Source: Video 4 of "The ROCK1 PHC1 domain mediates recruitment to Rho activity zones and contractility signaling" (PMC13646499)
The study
The authors use live TIRF microscopy of human U2OS cells to ask how the kinase ROCK1 is coupled to the small GTPase Rho during local cell contraction signalling at the plasma membrane.

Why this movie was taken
It tests point mutants of the isolated C-terminal PHC1 domain of ROCK1, at residues chosen from an AlphaFold model of a possible contact with Rho-family GTPases. Three panels, each one representative cell shown twice: left, mCitrine-GEF-H1 C53R, a constitutively active Rho activator used both to stimulate the network and to report Rho activity; right, the mCherry-tagged mutant. A: mutA (A1292R). B: mutB (F1174A, L1199A, E1203K). C: mutC (all four). Greyscale; TIRF shows signal at or close to the membrane on the glass. Collagen-coated glass, imaging started 42 h after plating; 7.5 images per min (8 s apart), clock 00:00 to 29:52 min:sec. Scale bars 10 µm.

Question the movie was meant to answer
How does the signal of each mutant behave in space and time at the plasma membrane, compared with GEF-H1 C53R in the same cell?

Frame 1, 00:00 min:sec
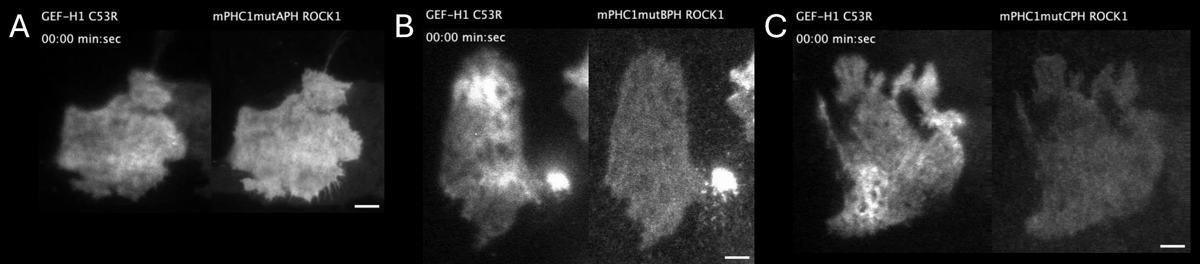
These U2OS cells are running a contraction signalling network on their adherent membrane. From other work, GEF-H1 loads Rho with GTP, and active Rho binds GEF-H1 and draws more of it to the membrane, a positive feedback. Rho also activates ROCK1, which raises myosin activity and contraction; slower inhibition then ends each local episode, giving pulses or waves. The C53R mutation frees GEF-H1 from microtubules, so it both drives Rho and marks where Rho is active. The isolated PHC1 domain lacks the kinase and the classical Rho-binding region, so its mutants test whether the predicted surface is needed for PHC1 to follow active Rho.

At the start, Rho signalling is already uneven in B and C. GEF-H1 is enriched toward one end of cell B and in a band near the other, and in cell C it forms a mesh-like patch near one edge and lines a margin and protruding lobe. MutB and mutC are spread almost evenly under those same cells, without matching enrichments. In cell A, GEF-H1 shows only mild variation and mutA fills a similar footprint, so co-recruitment cannot be judged there. The even mutant signal is probably cytosolic or nonspecifically membrane-bound protein; only time will show whether any mutant follows GEF-H1 changes.

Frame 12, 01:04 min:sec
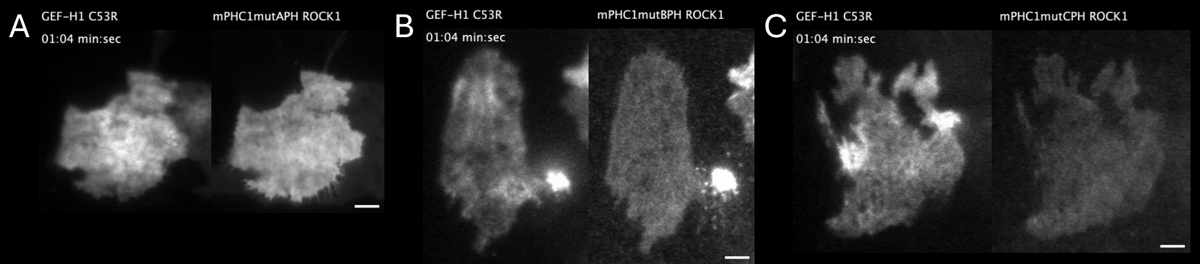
Rho signalling in cells B and C runs through local pulses that rise and collapse within about a minute. In cell B, the GEF-H1 enrichment near one end dissolves within roughly 30 s, leaving faint streaks. The band near the other end first strengthens and spreads across the cell, then has largely faded by 01:04. In cell C, activity leaves the mesh-like patch and reappears farther along the same margin, while the protruding lobe brightens. This shift looks like a short travelling wave, probably positive feedback igniting neighbouring membrane while delayed inhibition shuts down the region behind. The cell outlines barely change, so loss of membrane contact cannot explain the fading.

MutB and mutC stay even throughout, neither rising nor falling with GEF-H1. That is stronger evidence than the first frame that these mutants do not follow active Rho, though weak recruitment could be lost in their dim signal. In cell A, GEF-H1 climbs more slowly but substantially, by roughly 40% over the central region by 01:04, while mutA there changes by about 1% or less. That makes cell A's first pulse an early test of mutA too.

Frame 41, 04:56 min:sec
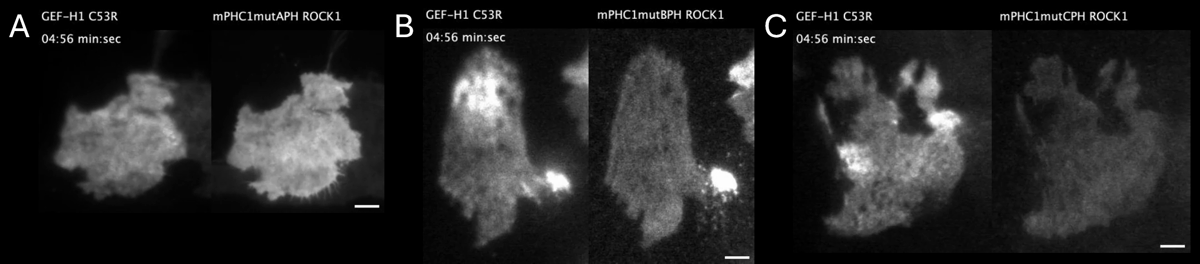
Rho signalling now sweeps across cell C in successive waves. GEF-H1 fills the central membrane by 01:44, peaks nearer the notch around 02:20 and reaches the protruding lobe by 03:04. Meanwhile a second front starts at the opposite margin, runs toward the far end and fades by 04:16. The margin patch and lobe are active again at 04:56, as they were at 01:04 and 03:04. Recurrence about every two minutes suggests that inhibition, probably from contraction-linked feedback, wears off and lets the same membrane become excitable again. In cell B, activity appears successively from the end near its bright neighbour toward the other end, strongest there at 04:56, consistent with a wave or a series of separate pulses.

MutC shows no patch even under cell C's strongest wave, so missed weak recruitment is now less likely; mutB also stays even. Cell A completes a slower pulse over its whole centre: GEF-H1 peaks near 01:30, about half again above its starting level, and is back to baseline by about 03:30. MutA shows no counterpart at that peak; it is at most about 3% higher near 03:00, after GEF-H1 has fallen, so it does not track this pulse.

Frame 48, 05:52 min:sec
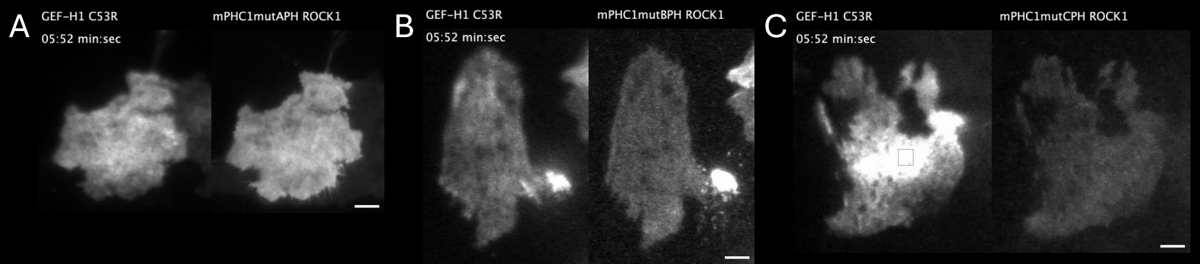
Cell C now fires its broadest Rho pulse so far, as two active sites spread toward each other and merge. From 05:12, GEF-H1 expands inward from the margin patch and from the lobe beside the notch. By 05:36 the fronts have joined across tens of micrometres of central membrane, and the band is still broadening at 05:52. Both regions probably ignited the recovered membrane between them through Rho–GEF-H1 positive feedback, although near-synchronous local firing would look similar. The far end and the flank below the lobe stay weaker, perhaps because inhibition persists there after the earlier wave.

MutC shows no matching band, the strongest evidence yet that it does not follow active Rho. In cell B, the end patch holds until about 05:12 and is nearly gone by 05:52, with no clear wave leaving it. MutB stays even through this collapse. In cell A, central GEF-H1 is flat at first but has begun a new rise by 05:52, roughly four minutes after its first pulse peaked; mutA has not changed.

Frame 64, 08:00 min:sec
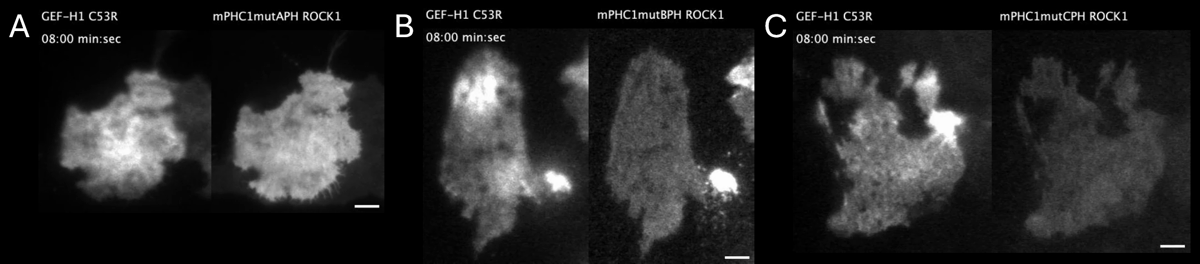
Cell C's Rho network now shuts down its broad pulse and becomes locally excitable again. The merged GEF-H1 band breaks up by 06:16: its margin side clears first while activity enters the far end, weak at 05:52. By 06:32 only a central island and a far-end patch remain strong. The island shrinks inward until 06:56 and is gone by 07:20, probably because delayed inhibition has caught up from all sides. The protruding lobe, dimmed at 06:32, is the first to refire, already bright by 07:20 and edging inward at 08:00, while the margin patch only begins to return.

Cell A fires a strong Rho pulse over its whole central membrane. GEF-H1 rises by about three quarters to a peak near 07:04, roughly five and a half minutes after its first, and is falling by 08:00. The slow, nearly synchronous rise suggests that this region oscillates together rather than passing waves along. MutA changes by only 1% at the peak, so this is a good test and argues that A1292R alone uncouples PHC1 from active Rho.

Cell B stays weakly active until an intense patch ignites at one end between 07:36 and 08:00, with a fainter rise near its bright neighbour. MutB does not follow this sharp onset, and mutC follows neither collapse nor refiring.

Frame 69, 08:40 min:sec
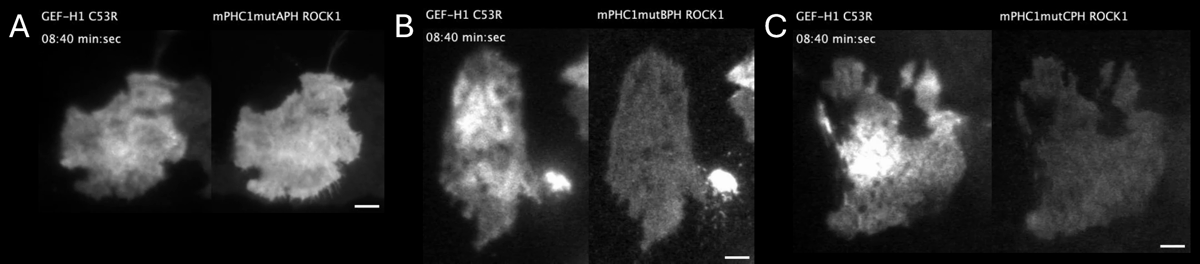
Cell C's recovered margin patch now fires a travelling Rho wave while the lobe's pulse ends. GEF-H1 rises sharply along the margin at 08:16 and its front advances inward by roughly 13 µm by 08:40, about 0.6–0.7 µm/s, while the patch's earlier-lit side toward the ragged edge is already dimming, as expected if delayed inhibition trails the feedback-driven front. The lobe loses most of its enrichment from 08:16 after edging only slightly inward. Unlike at 05:12, the two sites are out of phase and no fronts meet; membrane beside the lobe was probably still inhibited.

In cell B, two pulses meet. The end patch moves inward, leaving the tip dim by 08:40, while the pulse beside the bright neighbour roughly doubles its GEF-H1 by 08:24; by 08:32–08:40 the two join at mid-cell, mainly along the flank away from the neighbour. This is clearer evidence of a wave than the earlier stationary patch.

MutC and mutB remain even beneath the moving fronts, again showing no detectable coupling to active Rho. In cell A, central GEF-H1 falls steeply from its pulse, while mutA stays within a few percent and is if anything slightly higher, so it does not follow the fall.

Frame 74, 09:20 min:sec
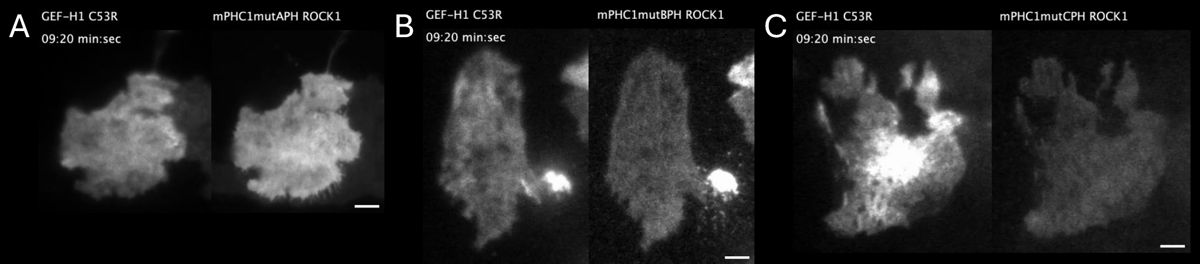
Cell C's Rho wave now crosses the cell: GEF-H1's strongest zone moves roughly 10 µm from the margin side to the central membrane below the notch in 40 s, about 0.3 µm/s. The leading front stops short of the lobe by about 09:00 while the margin membrane keeps dimming behind, so activity is relocating rather than just spreading, as expected if delayed inhibition trails a feedback-driven front. The lobe beside the notch also brightens again by 09:20, which suggests it has partly recovered since its last pulse, though the wave's arrival and local refiring cannot be separated.

In cell B, the joined pulses end. GEF-H1's patches fade quickly by 08:56, remnants persist along the flank away from the bright neighbour, and the last focus there is nearly gone by 09:12. Inhibition has probably overtaken the broken front; its remaining GEF-H1 is almost as even as mutB.

MutC shows no moving band and mutB no decline with the collapse, extending the evidence for uncoupling. In cell A, GEF-H1 returns to baseline, ending a pulse that lasted over three minutes, while mutA keeps its level through the fall.

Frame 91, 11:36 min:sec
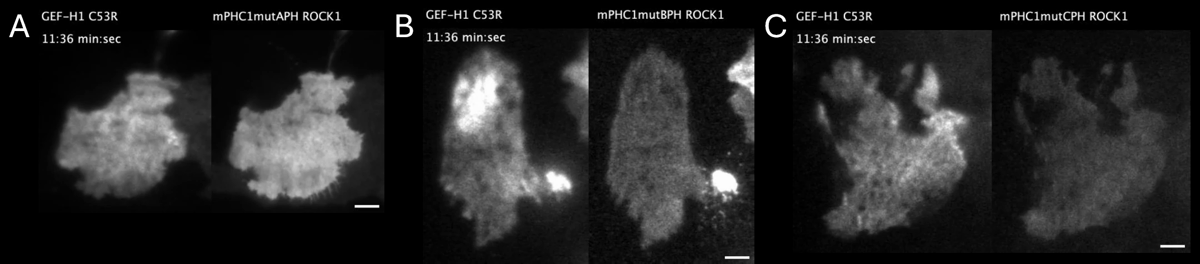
Cell C's wave stalls in the centre and the membrane behind it fires again. By 10:08 GEF-H1 has spread from the central site back to the margin, which had dimmed by 09:20; this comes a little under two minutes after the margin fired at 08:16, fitting the earlier recovery estimate. The central site probably reignited the recovered margin through Rho–GEF-H1 feedback, though local refiring is also possible. The lobe pulses strongly at the same time and stays intense from about 10:00 to 10:32. All three sites then collapse: by 10:48 they are shrinking remnants, and by 11:12 only weak enrichment is left, mainly at the lobe's edge. Near-synchronous firing has probably left most of this membrane inhibited together.

Cell B stays nearly quiet until 10:48, then small foci near its earlier firing end grow by 11:36 into an intense patch, about three and a half minutes after the previous ignition there.

MutC follows neither the reversal nor the collapse, and mutB ignores the new pulse. Cell A rests at baseline between pulses and offers no new test of mutA.

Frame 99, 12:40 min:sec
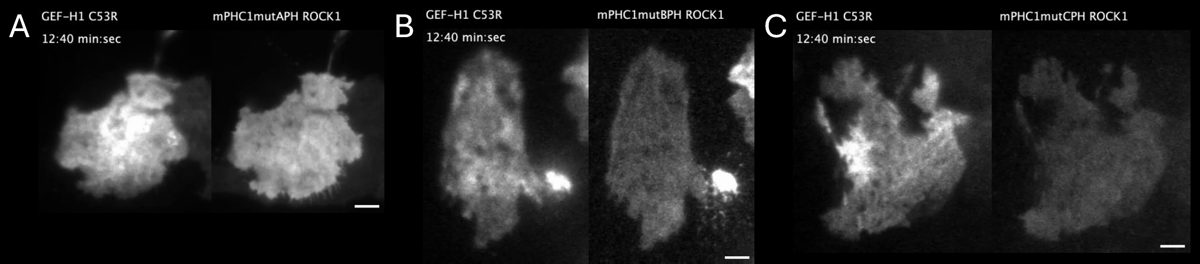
Rho activity pulses in cell A for the third time. GEF-H1 builds over the central membrane from about 11:40 and by 12:40 is more than half above its resting level, close to its peak and nearly as strong as the pulse around 07:04, which came a little over five and a half minutes earlier. The regular spacing points to an oscillator in which inhibition must decay before positive feedback can fire again. MutA shows no matching rise at this peak, strengthening the case that A1292R alone is enough to uncouple PHC1 from active Rho.

In cell B, the end patch becomes a short wave: its tip side dims while its inner edge advances several micrometres by 12:08. A separate pulse near the bright neighbour grows at the same time, and the two join at mid-cell by 12:08–12:16. The merged zone then breaks up by 12:32 into a focus on each flank, probably as inhibition catches up. MutB follows none of this.

Cell C's margin patch reignites around 12:32, about two and a half minutes after its last firing, and expands inward by 12:40, again without mutC.

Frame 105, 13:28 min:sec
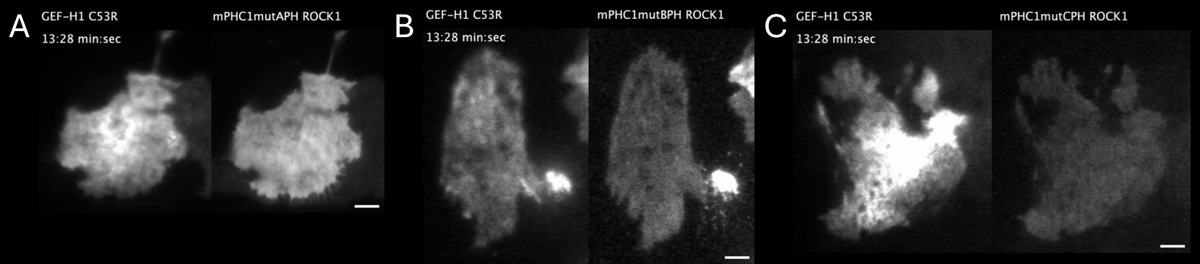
Cell C's Rho network fires another merged pulse, this time as a clear travelling wave joining an independent source. GEF-H1's front sweeps inward from the margin by roughly 20 µm between 12:40 and 13:12, about 0.6 µm/s. The lobe ignites by 12:56 while the membrane between is still dim, so that front did not trigger it. Lobe and margin probably recovered at similar times after their near-synchronous collapse. The two regions join below the notch by 13:20, and the original margin dims by 13:28, consistent with delayed inhibition behind the front. A weaker arm reaches toward the far end, but the outer flank lights little, perhaps because it is less excitable.

MutC shows no moving band under this intense wave. In cell B, the last remnant of the merged pulse drifts along the flank away from the neighbour, staying bright at 12:48–13:04 before fading, again without mutB. Cell A's central enrichment peaks near 12:48 and declines only modestly by 13:28, and mutA shows no drop, a weak test.

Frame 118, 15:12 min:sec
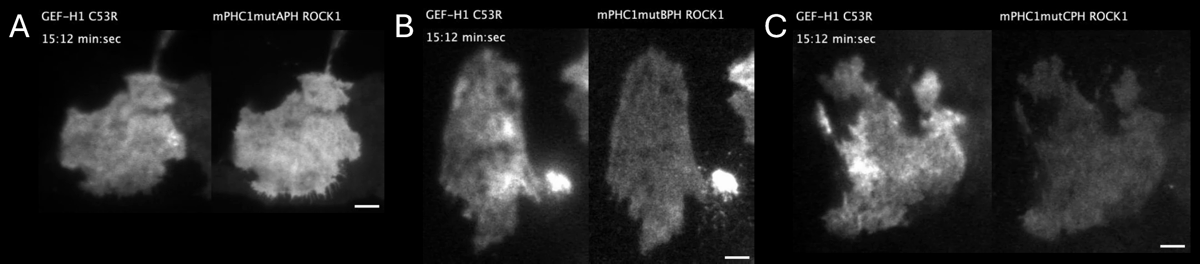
Cell C's Rho wave again reaches the centre and then re-excites the margin it came from, much as it did around 10:08. By 14:00 GEF-H1 has cleared from the margin and the arm toward the far end, and activity is confined to the membrane below the notch and the lobe. Activity then extends back toward the margin from 14:16, and the margin is intense by 14:40, about two minutes after its 12:32 ignition. The repeat favours the central site reigniting recovered membrane, though local refiring remains possible. The band splits into two shrinking islands by 14:56, and only the margin patch is still strong at 15:12, probably because inhibition arrived there last.

In cell B, GEF-H1 foci appear along the flank facing the bright neighbour by 14:56 and strengthen into two separate patches by 15:12, so this pulse starts away from the usual end.

MutC and mutB follow none of this. Cell A's central GEF-H1 has returned nearly to baseline by 14:40. MutA was slightly raised near 13:36, after the GEF-H1 peak, and slips back by only about 5%, so its small change is late rather than a copy of the pulse.

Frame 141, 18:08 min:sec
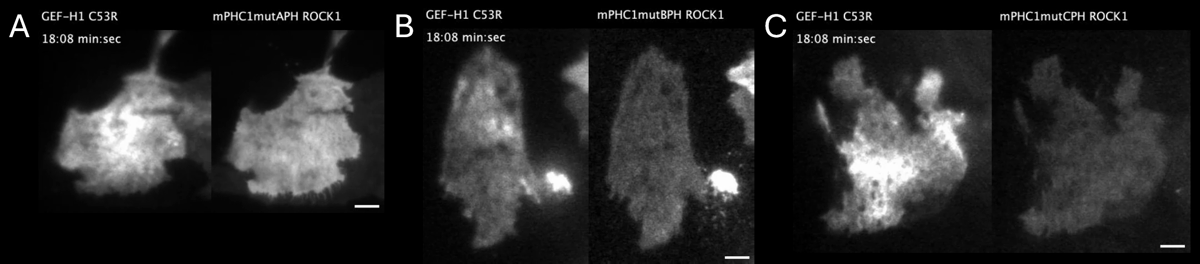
Rho fires its fourth pulse in cell A. GEF-H1 begins to rise over the central membrane by 17:36 and is intense and still rising at 18:08, nearing the 07:04 pulse, while mutA changes by only about 1%. This keeps the rhythm of five to six minutes and again argues that A1292R alone prevents detectable PHC1 recruitment to active Rho.

In cell C, the margin patch is gone by 15:36. The membrane at the lobe beside the notch then ignites by 16:32 and stays intense but confined for over a minute, probably because adjoining membrane is still inhibited. By 18:08 that activity has moved onto the edge of the outer flank just below the lobe, a strip that also lit at 06:00 and 14:40. A new pulse starts around 18:00 in the membrane between far end and centre, and by 18:08 the margin and centre fire broadly. Dimmer membrane still separates this band from the lobe, favouring independent recovery, over three minutes after the margin's last ignition.

In cell B, activity shifts from the flank patches to the usual end by 16:08, then fades by 17:36; small flank foci are bright at 18:08. MutB and mutC follow none of this.

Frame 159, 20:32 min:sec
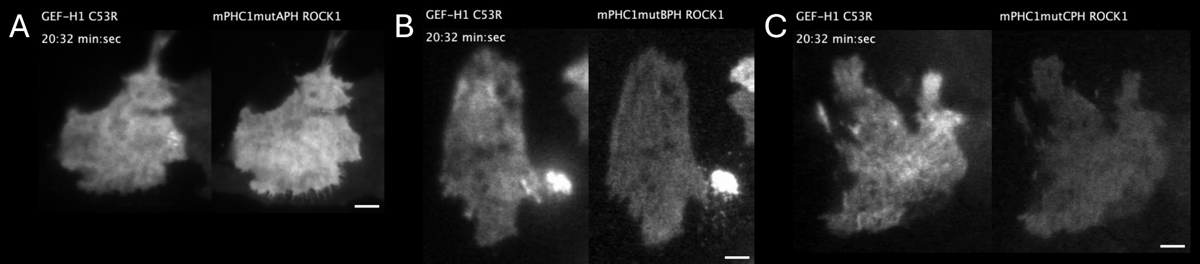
Cell C's Rho network repeats its reversing wave for the third time, after the ones near 10:08 and 14:40, and then goes almost quiet. GEF-H1 activity spans margin and centre at 18:32, then clears from the margin and gathers into an intense patch below the notch by 18:56. It extends back to the margin by 19:44, about two minutes after that membrane fired. The repeat favours the centre reigniting recovered membrane, although local refiring remains possible. The lobe's base flares from 19:20, separately at first. All sites break into shrinking islands by 20:08 and are nearly gone by 20:32, so inhibition probably now covers most of the membrane together.

In cell B, activity spreads from the flank foci to the usual end, peaks around 18:56–19:20 and collapses by 20:32, again without mutB. Cell A's central pulse peaks near 18:40 and fades over about two minutes. MutA shows only a rise of a few percent, greatest near 19:52 when most GEF-H1 has already left, so it mirrors neither the rise nor the fall; such a late, small change could come from contraction altering the thickness of cell near the glass. MutC likewise ignores the reversal and collapse.

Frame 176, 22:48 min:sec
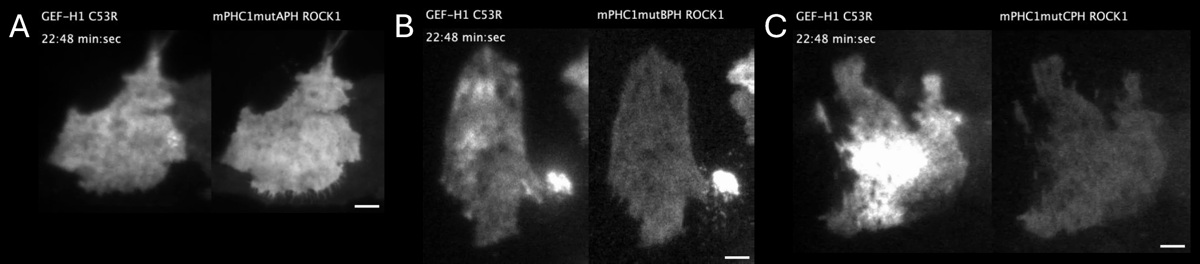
Cell C's Rho network recovers from its quiet phase and fires one of its strongest pulses. GEF-H1 stays low until 21:36, then rises weakly near the far end by 22:00. By 22:24 activity extends from that end toward the margin, and by 22:48 it fills the margin and centre below the notch so intensely that the display saturates. The order suggests a wave running inward from the far end side, as at about 18:00, although near-simultaneous local firing is possible. The long, widespread lull probably let inhibition wear off across much of the membrane, so positive feedback met little resistance; the lobe does not join strongly.

Cell B shows its clearest long-range wave. GEF-H1 ignites on the flank beside the bright neighbour by 21:20, spreads across the cell by 22:00 and has moved past mid-cell by 22:48, leaving its origin dim. The usual end brightens ahead of it, probably independently.

MutC stays even beneath this strong test, and mutB ignores the wave. Cell A remains nearly flat, giving no new test of mutA.

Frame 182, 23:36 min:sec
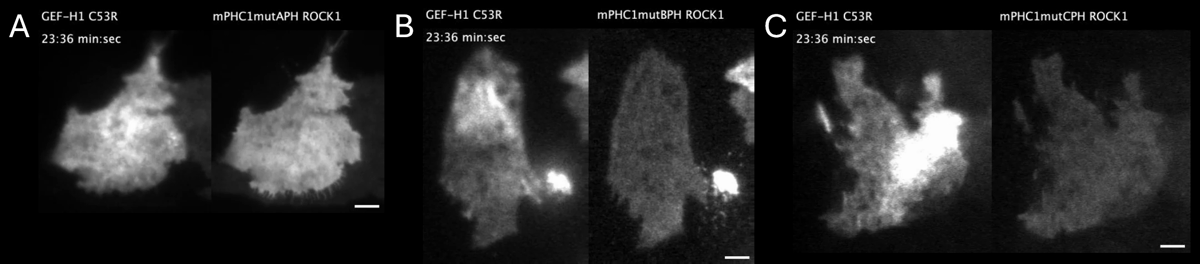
Cell C's Rho pulse becomes a travelling wave that crosses into the lobe, so the lobe joins after all, with a delay. GEF-H1 spreads patchily from the centre into the lobe's base by 22:56–23:04 and saturates the lobe by about 23:20, a front speed of roughly 0.5 µm/s. Averaged over the cell, GEF-H1 now reaches its highest level so far. The margin dims from 23:04 and the far end weakens, so delayed inhibition probably trails the front and narrows the active zone. Continuity favours the wave igniting a recovered lobe, perhaps helped by local firing. The lower outer flank again resists invasion.

In cell B, the wave joins the foci near the usual end. GEF-H1 gathers there into one broad patch by 23:12–23:28 while mid-cell dims, consistent with the front reaching membrane that was already active.

MutC shows no moving band and mutB no patch, even with such strong GEF-H1 recruitment. Cell A begins its fifth central pulse: GEF-H1 is already about half above its resting level by 23:36, while mutA rises no more than about 4%.

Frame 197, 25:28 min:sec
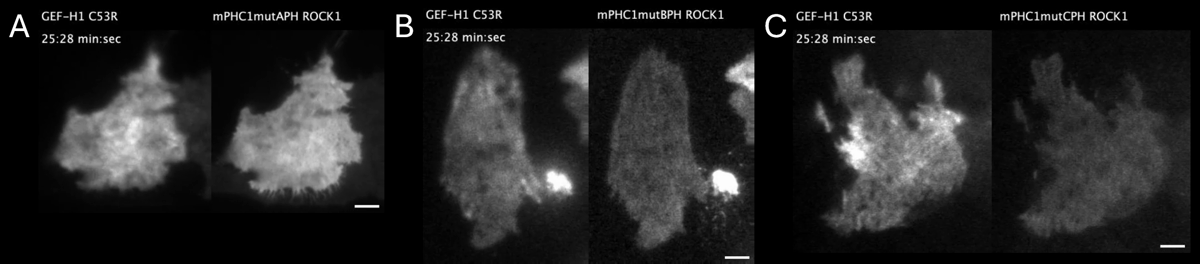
Cell C's Rho wave dies against the cell edge, and the network then restarts at the margin. From 23:36 GEF-H1 clears from the centre toward the lobe, leaving one intense island at its base by 24:24 and only weak enrichment by 24:48. The active zone was probably trapped between freshly inhibited membrane behind it and the cell boundary ahead. This time it does not reverse from the centre. Instead, a small margin focus appears by 25:12 and becomes an intense patch by 25:28, roughly three minutes after that membrane last fired. The membrane between stays dim, which favours local refiring after recovery.

In cell B, the patch near the usual end fades by 24:08 as the flank beside the bright neighbour, the previous wave's origin, refires. That pulse is gone by 24:48 without spreading, perhaps because mid-cell membrane was still inhibited.

MutC and mutB follow none of these changes. Cell A's pulse peaks near 24:16, about 70% above rest and about five and a half minutes after the last, then falls by 25:28. MutA stays within about 1% through peak and fall, so this is another real test that it does not follow active Rho.

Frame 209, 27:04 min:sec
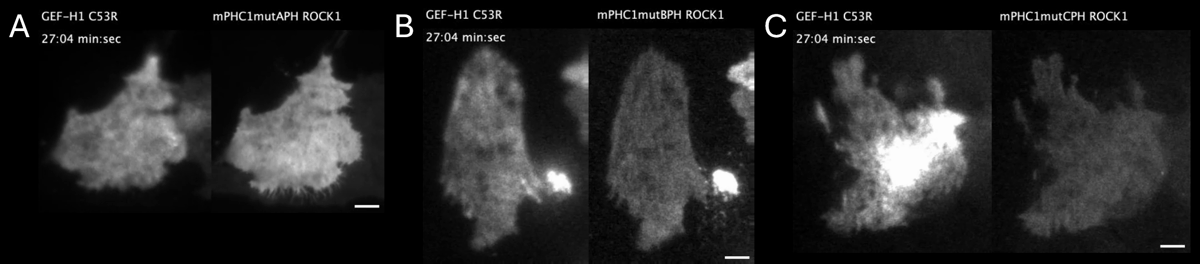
Cell C's restarted margin patch becomes another strong travelling Rho wave that crosses to the lobe. GEF-H1's front runs inward by roughly 17 µm between 25:28 and 26:00 (about 0.5 µm/s), then slows and nearly stalls below the notch until 26:48. Meanwhile the margin dims from 26:16 and a weak arm toward the far end dies away, so trailing inhibition probably compresses the active zone into a central island. Rather than collapsing there, activity joins the lobe, which goes from moderate to saturating between 26:48 and 27:04, over three minutes after its last peak. The lobe fires almost all at once, faster than the front was moving, so it was probably already recovered and close to threshold, with local ignition helping the wave across.

MutC shows no counterpart to the front, the island or the lobe's abrupt onset. Cell B has only faint flank foci that do not spread, a weak test of mutB. Cell A's central GEF-H1 enrichment flattens by about 26:32 without a visible mutA change.

